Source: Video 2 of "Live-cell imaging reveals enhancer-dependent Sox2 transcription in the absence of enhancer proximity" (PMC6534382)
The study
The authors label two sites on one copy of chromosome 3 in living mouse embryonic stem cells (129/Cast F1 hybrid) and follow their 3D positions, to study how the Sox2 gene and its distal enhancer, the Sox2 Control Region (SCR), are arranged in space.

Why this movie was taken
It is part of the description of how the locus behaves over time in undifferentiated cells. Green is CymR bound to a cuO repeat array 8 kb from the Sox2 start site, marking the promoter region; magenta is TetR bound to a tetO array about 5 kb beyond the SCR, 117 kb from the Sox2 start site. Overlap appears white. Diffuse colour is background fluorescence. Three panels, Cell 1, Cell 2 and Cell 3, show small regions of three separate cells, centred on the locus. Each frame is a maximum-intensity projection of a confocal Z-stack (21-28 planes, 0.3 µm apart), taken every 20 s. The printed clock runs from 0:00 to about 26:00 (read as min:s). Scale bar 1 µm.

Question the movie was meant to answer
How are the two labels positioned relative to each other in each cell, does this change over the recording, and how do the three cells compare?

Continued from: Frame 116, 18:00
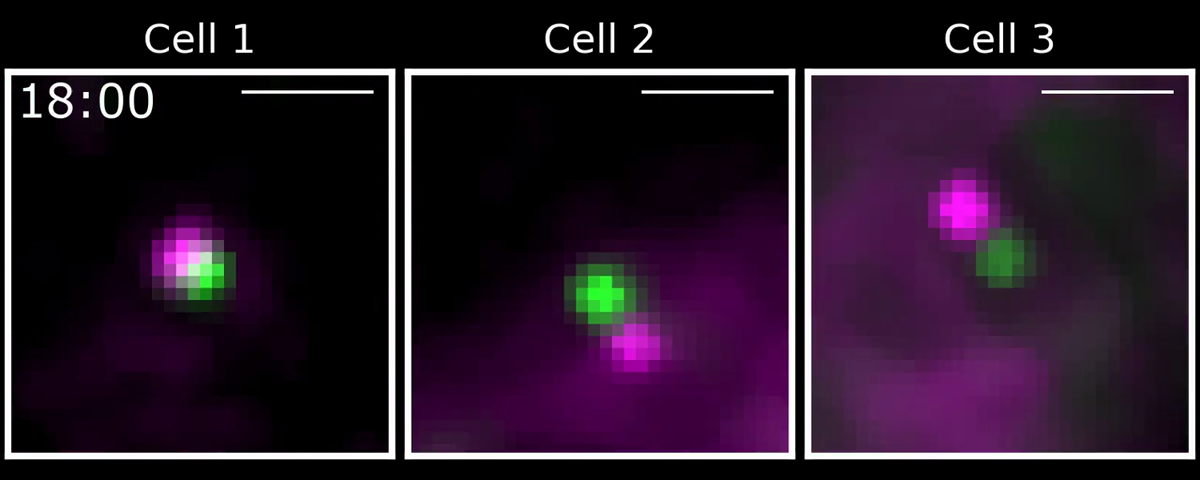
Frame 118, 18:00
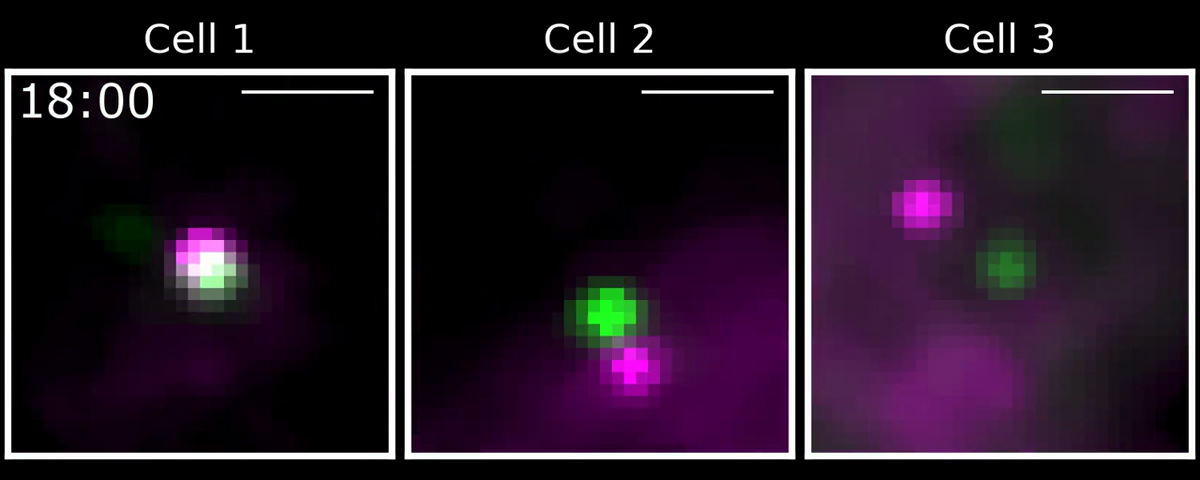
The Sox2 locus in Cell 3 stretches further, to the widest spacing seen in any cell so far. In one 20 s step (the printed clock still reads 18:00), the TetR-marked SCR end goes from about 0.5 to 0.8 µm from CymR, leaving a clear gap. Both tags remain single spots, so this is a real opening of the locus, though CymR is still dim. Cell 3 has now gone from near-coincidence to its widest spacing so far in under two minutes, which supports a fibre that explores a broad range rather than one held at a preferred spacing. Loss of a cohesin loop or a pull from moving neighbouring chromatin could add to random motion. A stretch due to chance alone should recoil quickly.

Cell 2 keeps about 0.45 µm while its axis tilts slightly; TetR is bright again, so its earlier dimness was probably focus. Cell 1 tightens to about 0.1 µm with strong overlap. The three cells thus differ more in spacing than at the start, showing that one locus can be compact or wide open in undifferentiated cells.

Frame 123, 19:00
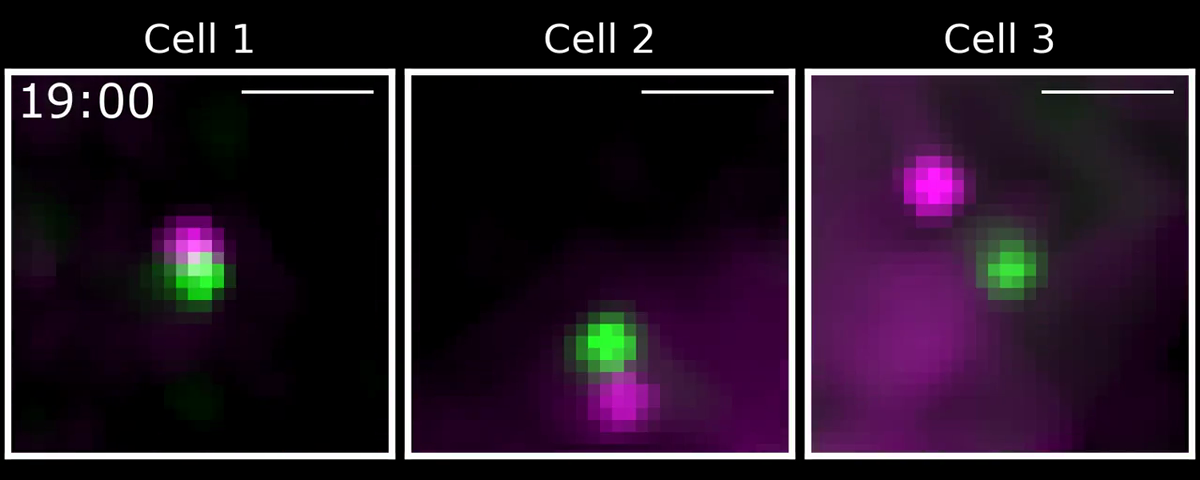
The Sox2 locus in Cell 3 stays stretched instead of snapping back. Its CymR and TetR tags keep a clear gap through two more acquisition steps, at about 0.75 µm and then roughly 0.85 µm, slightly beyond the previous maximum. CymR is bright again at 19:00, so dim signal does not explain the spacing. I expected a chance stretch to recoil quickly, as Cell 3's did just after 3:00, so about 40 s without recoil hints at something slower, probably a local unfolding, loss of a cohesin loop or a pull from neighbouring chromatin. Random motion can still linger this long, so the case is modest.

In Cell 2 the tags hold about 0.45 µm while the TetR-marked SCR end pivots slightly, consistent with its open fold. In Cell 1 TetR swings round CymR and back at about 0.2 µm, always overlapping it. Cell 3 is now several times more extended than Cell 1, and each locus reorients without leaving its current spacing range.

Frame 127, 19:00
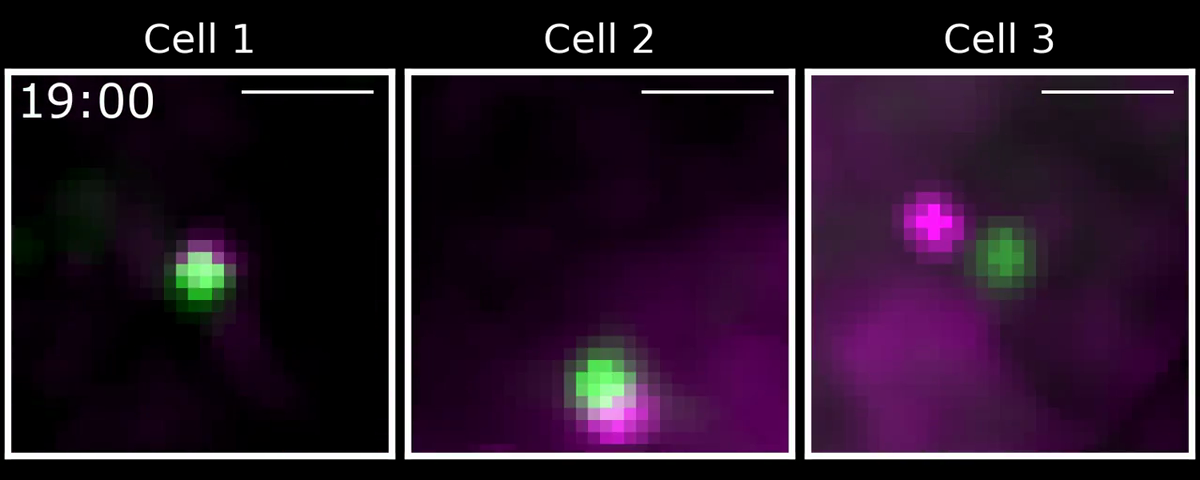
The Sox2 locus begins to re-fold in Cell 3, over two 20 s steps (the printed clock still reads 19:00). Its CymR and TetR tags close from about 0.85 to 0.75 and then 0.6 µm as the axis tilts, but remain separate. This slower relaxation favours a large fluctuation recoiling in stages over a lasting unfolding, and so weakens my case for a slow process holding it open. Renewed loop extrusion or tilting into depth could also shorten the distance.

In Cell 2 the TetR-marked SCR end first pivots outward to about 0.5 µm, then moves in to roughly 0.25 µm with clear overlap, among its closest approaches. An open fold therefore still permits sudden compaction.

In Cell 1 the tags stay about 0.25 µm apart, then nearly coincide, though TetR is much weaker, making that spacing less certain. All three loci tighten in the last step, but they lie in separate cells, so this is probably chance.

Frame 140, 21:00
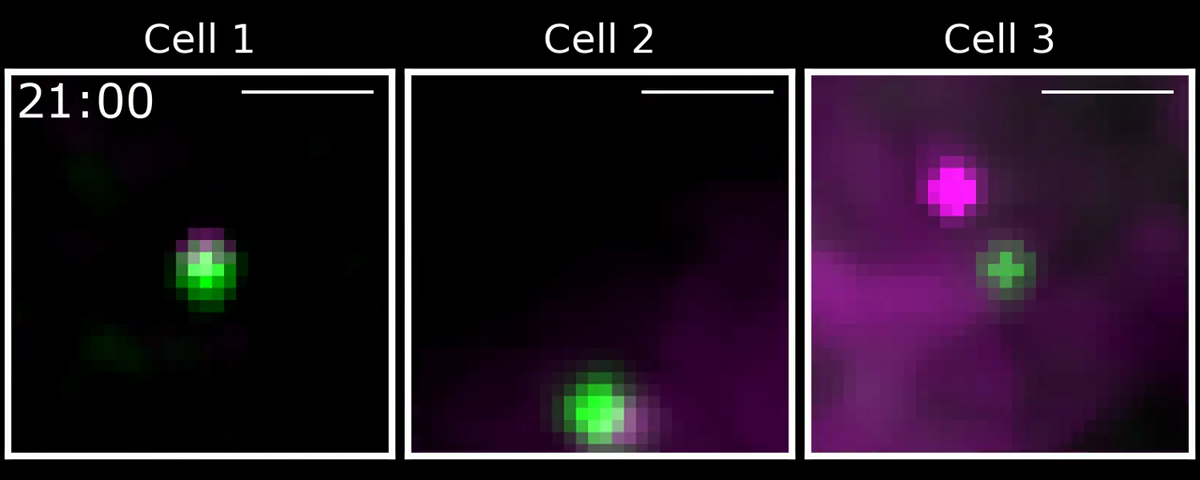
The Sox2 locus in Cell 3 stops re-folding and stretches again. Its CymR and TetR tags close only to about 0.5 µm, hover near 0.6 µm, then part to just over 0.7 µm as the axis steepens. The recoil I described at 19:00 therefore did not run to completion. With Cell 3 open since about 18:00, the case for a minutes-long extended state regains ground. Local unfolding, loss of a cohesin loop or tethering to moving chromatin could each sustain it, and slow polymer relaxation remains possible.

Cell 2 stays close for one more step, at about 0.2 µm, reopens to just over 0.4 µm, then closes to roughly 0.2 µm again as the TetR-marked SCR end swings to CymR's side. Its open fold is thus interrupted by short compactions, though weak TetR makes the last distance less exact.

Cell 1 stays within about 0.2 µm while TetR changes sides and briefly fades. Cells 1 and 2 end similarly compact and Cell 3 wide open, but Cell 2 has reached this spacing only in single steps or pairs of steps, so this need not be a lasting change of regime.

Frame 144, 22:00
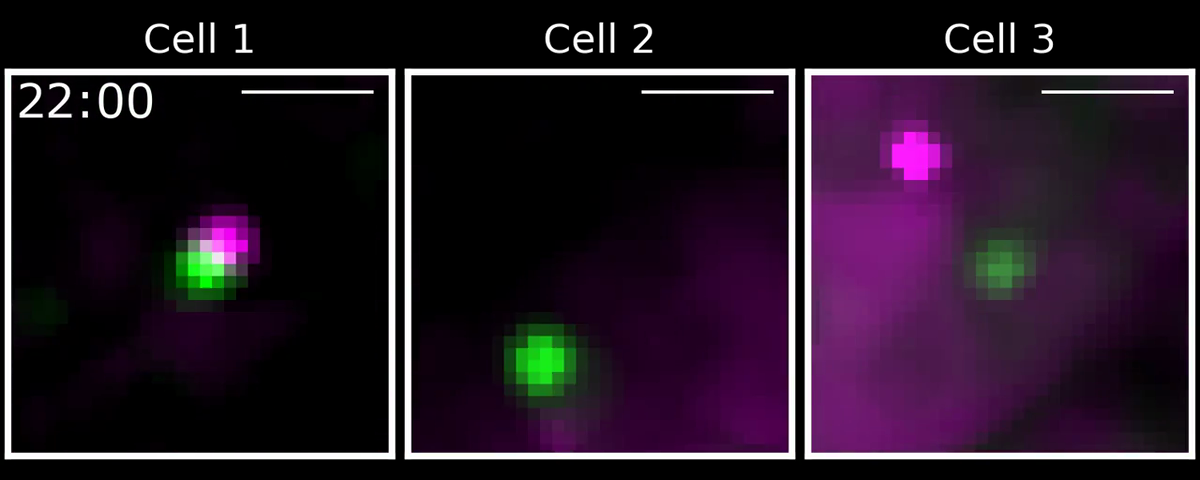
The Sox2 locus in Cell 3 unfolds to its widest state yet, moving past the previous maximum instead of resuming its recoil. In the first 20 s step the TetR-marked SCR end goes from just over 0.7 to about 1.2 µm from CymR. It then eases back to just over 1 µm. Both tags remain single spots, and CymR's dimness cannot create so large a gap. Minutes of extension with a new peak strengthen the case for a slowly relaxing open state, perhaps loss of a cohesin loop or a pull from neighbouring chromatin, with fast jostling on top. Even at 1.2 µm the fibre remains strongly folded.

Cell 1 opens slightly, to just over 0.2 µm, as TetR swings around CymR and brightens, so it is still compact.

Cell 2's spacing is only roughly known, because TetR reaches the edge of the crop and is partly cut off. What remains of it lies at least 0.3 µm from CymR in the first step and about 0.6 µm away in the second. The locus has therefore reopened, and its close approach at 21:00, when the centre of the TetR spot was still inside the crop, was brief.

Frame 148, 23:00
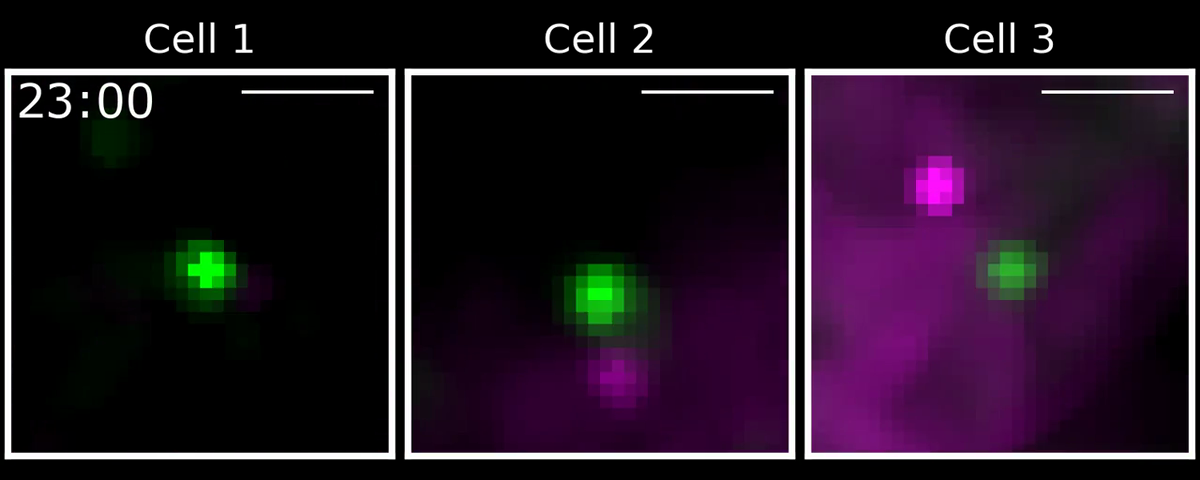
The Sox2 locus in Cell 3 re-folds gradually, from just over 1 µm to about 0.9 and then 0.85 µm, so the 1.2 µm peak was a fluctuation on top of an already open state. Most of the closing comes in the first 20 s step, and the tags remain clearly separate. About five minutes wide open still favours a slowly relaxing fold, whatever its cause.

In Cell 2 the TetR-marked SCR end is fully back in view, about 0.65 µm from CymR. It holds that distance through both steps while the axis tilts slightly. This confirms that the locus is open, wider than it was before its brief closing at 21:00, so that compaction did not displace the open fold.

Cell 1 stays at about 0.2 µm at first, but TetR almost vanishes by 23:00 while CymR stays bright. The faint remnant beside CymR cannot give a reliable spacing. Focus loss across the whole locus should dim both tags, so TetR signal fluctuation or bleaching is more likely than a structural change.

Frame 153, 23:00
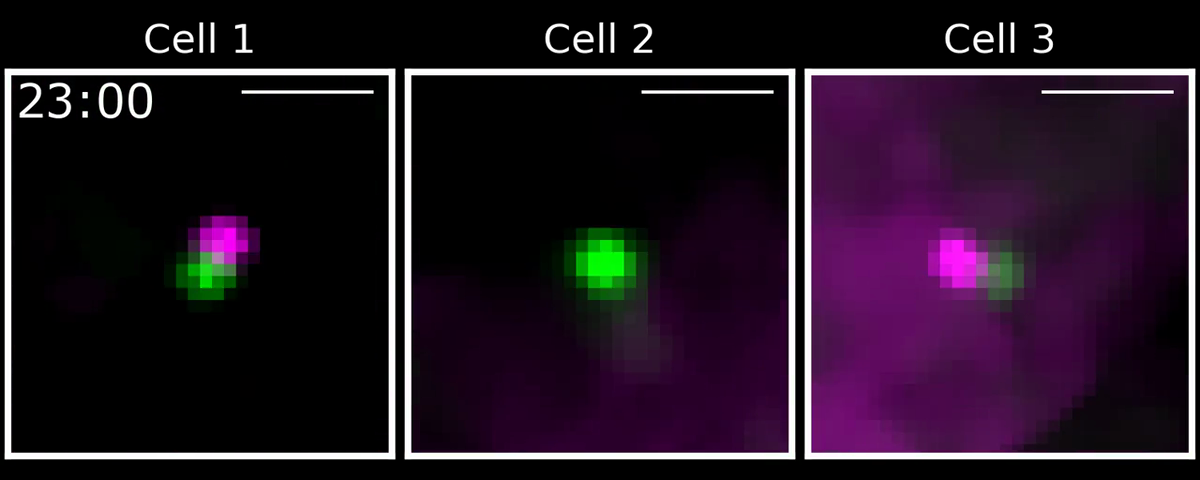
The Sox2 locus in Cell 3 re-folds abruptly and ends its long open spell, over two 20 s steps (the printed clock still reads 23:00). Its CymR and TetR tags first stay about 0.8 µm apart. In the second step the TetR-marked SCR end drops to roughly 0.35 µm from CymR, and their edges overlap. After about five minutes wide open, so fast a collapse resembles release of a tether or a sudden recoil more than cohesin gradually reeling in DNA, though tilting into depth could exaggerate it. CymR is dim, so the spacing is approximate.

In Cell 1 TetR is bright again at about 0.25 µm, then swings by roughly a right angle around CymR. This rules out the bleaching I offered for its loss at 23:00, and the locus is still compact.

Cell 2 first holds its open state at about 0.65 µm. TetR then fades from view while CymR stays bright, so its final spacing cannot be read and the fading is not evidence of folding.

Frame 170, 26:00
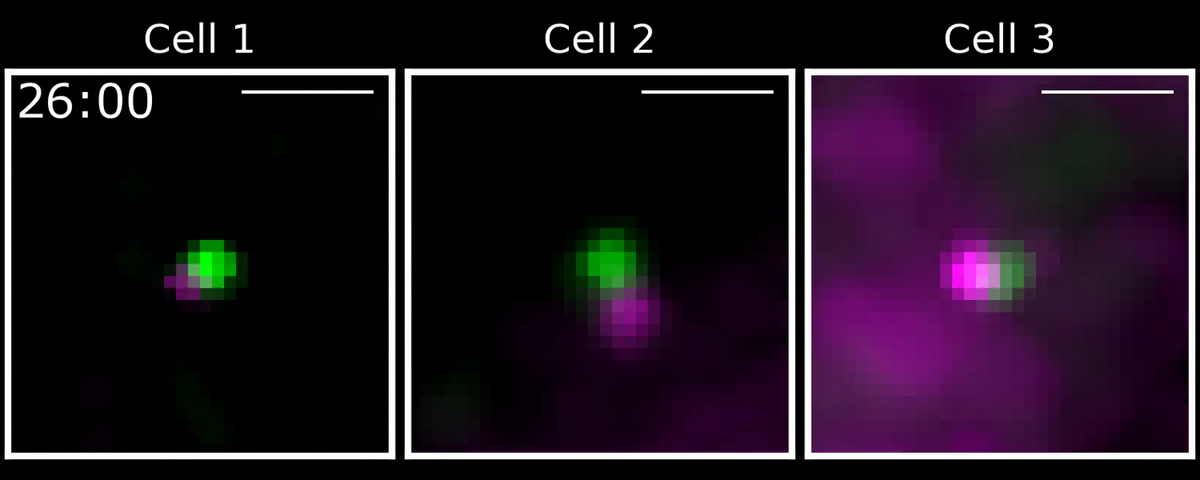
The Sox2 locus in Cell 3 stays folded after its collapse and tightens further. Its CymR and TetR tags close from about 0.35 to just over 0.2 µm, then hold 0.15-0.2 µm with strong overlap, outlasting the earlier minute-long pairings. They nearly coincide once, at about 0.1 µm, before springing to just over 0.3 µm in one step and ending near 0.25 µm. A locus lately 1.2 µm open can thus become as compact as Cell 1's. Once collapsed, it may be held by a cohesin loop or local folding, but the late rebound shows no rigid lock, and dim CymR and hidden depth limit the case.

Cell 2's TetR is visible again, at 0.6-0.75 µm, confirming that its fading was not folding. This is Cell 2's widest spell, before the fibre closes over the last three steps to about 0.4 µm with edges touching.

Cell 1 stays within about 0.3 µm, passing twice through near-coincidence.

Over 26 minutes, fast jostling therefore rides on slower folding states: lasting compaction in Cell 1, a mostly open fold in Cell 2 and switching in Cell 3. Neither stable pairing nor one shared geometry appears, and transcription remains unmeasured.

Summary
Each stem cell carries CymR and TetR tags flanking the Sox2-SCR unit on one chromosome 3. The chromatin between them is a flexible fibre, jostled by thermal and ATP-dependent motion and probably constrained by cohesin, bound proteins and its surroundings; a CTCF-bound element in the SCR is not needed for promoter-SCR contact (PMC9296009). In all three cells the tags shift within 20 s, and slower folding states seem to underlie this jostling.

Cell 1's locus stays compact, mostly within 0.2 µm and never clearly above 0.3 µm, while TetR repeatedly changes sides of CymR. Cell 2's starts near 0.5 µm, closes to about 0.3 µm by 1:00, and reopens by 5:00. It then stays mostly at 0.35-0.6 µm, with brief closures to about 0.2 µm near 20:00 and late in 21:00, widens to 0.6-0.75 µm from 22:00, and ends near 0.4 µm. Cell 3's locus varies most. Before 18:00 it usually spans 0.15-0.35 µm, with close pairings of about a minute near 10:00, 13:00 and 16:00. It opens from 18:00 to a 1.2 µm peak at 22:00, collapses late in 23:00, pairs closely for over a minute and ends near 0.25 µm.

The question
The tags' relative position differs between cells and changes throughout, with no stable pairing or shared geometry. Cell 1 is persistently close (median 0.13 µm) but reorients: TetR lies on opposite sides at 8:00 and 17:00. Cell 2 is mostly separated (median 0.46 µm; 0:00, 8:00, 17:00), with closer approaches such as late in 19:00. Cell 3 (median 0.26 µm) ranges from partial overlap (0:00, 8:00) through a clear gap (19:00) to strong overlap (16:00 and during 25:00).

The movie answers clearly for these three cells and partly in general. Projection hides depth, so distances are minima; Cell 2's TetR was cut by the crop at 22:00 and faint for one time point late in 23:00, and Cell 1's faded at 23:00. Three cells cannot show how common each behaviour is.

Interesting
1. Cell 3's locus stays open for about five minutes, then closes from 0.8 to 0.35 µm in one 20 s step. Extrusion alone is probably too slow, since in human cells it brings domain ends together at about 0.1 kb per second (PMC12695666); release of a tether or recoil of a stretched fibre fits better. I am confident of the opening but unsure of the cause. Test: 3D tracking with a third tag on neighbouring chromatin, with and without acute cohesin depletion.

2. Cell 1's locus stays compact while its axis turns, suggesting confinement in a small domain rather than a rigid bridge. I am fairly confident of the turning when the tags are 0.15 µm or more apart; below about 0.1 µm it cannot be told from localization error. Test: a co-localized two-colour control, and tracking after SCR deletion or acute cohesin loss.

3. Differences between cells outlast the fast jostling: Cell 1's fluctuations, and Cell 3's before 18:00, lose memory within about 40 s, while Cell 2's last minutes. This suggests slowly changing folding states. Confidence is moderate: one locus per cell, and Cell 3 switches. Test: longer tracks in many cells, comparing within-cell and between-cell variance, with cell-cycle markers and MS2-labelled Sox2 transcription to ask whether state affects bursting.

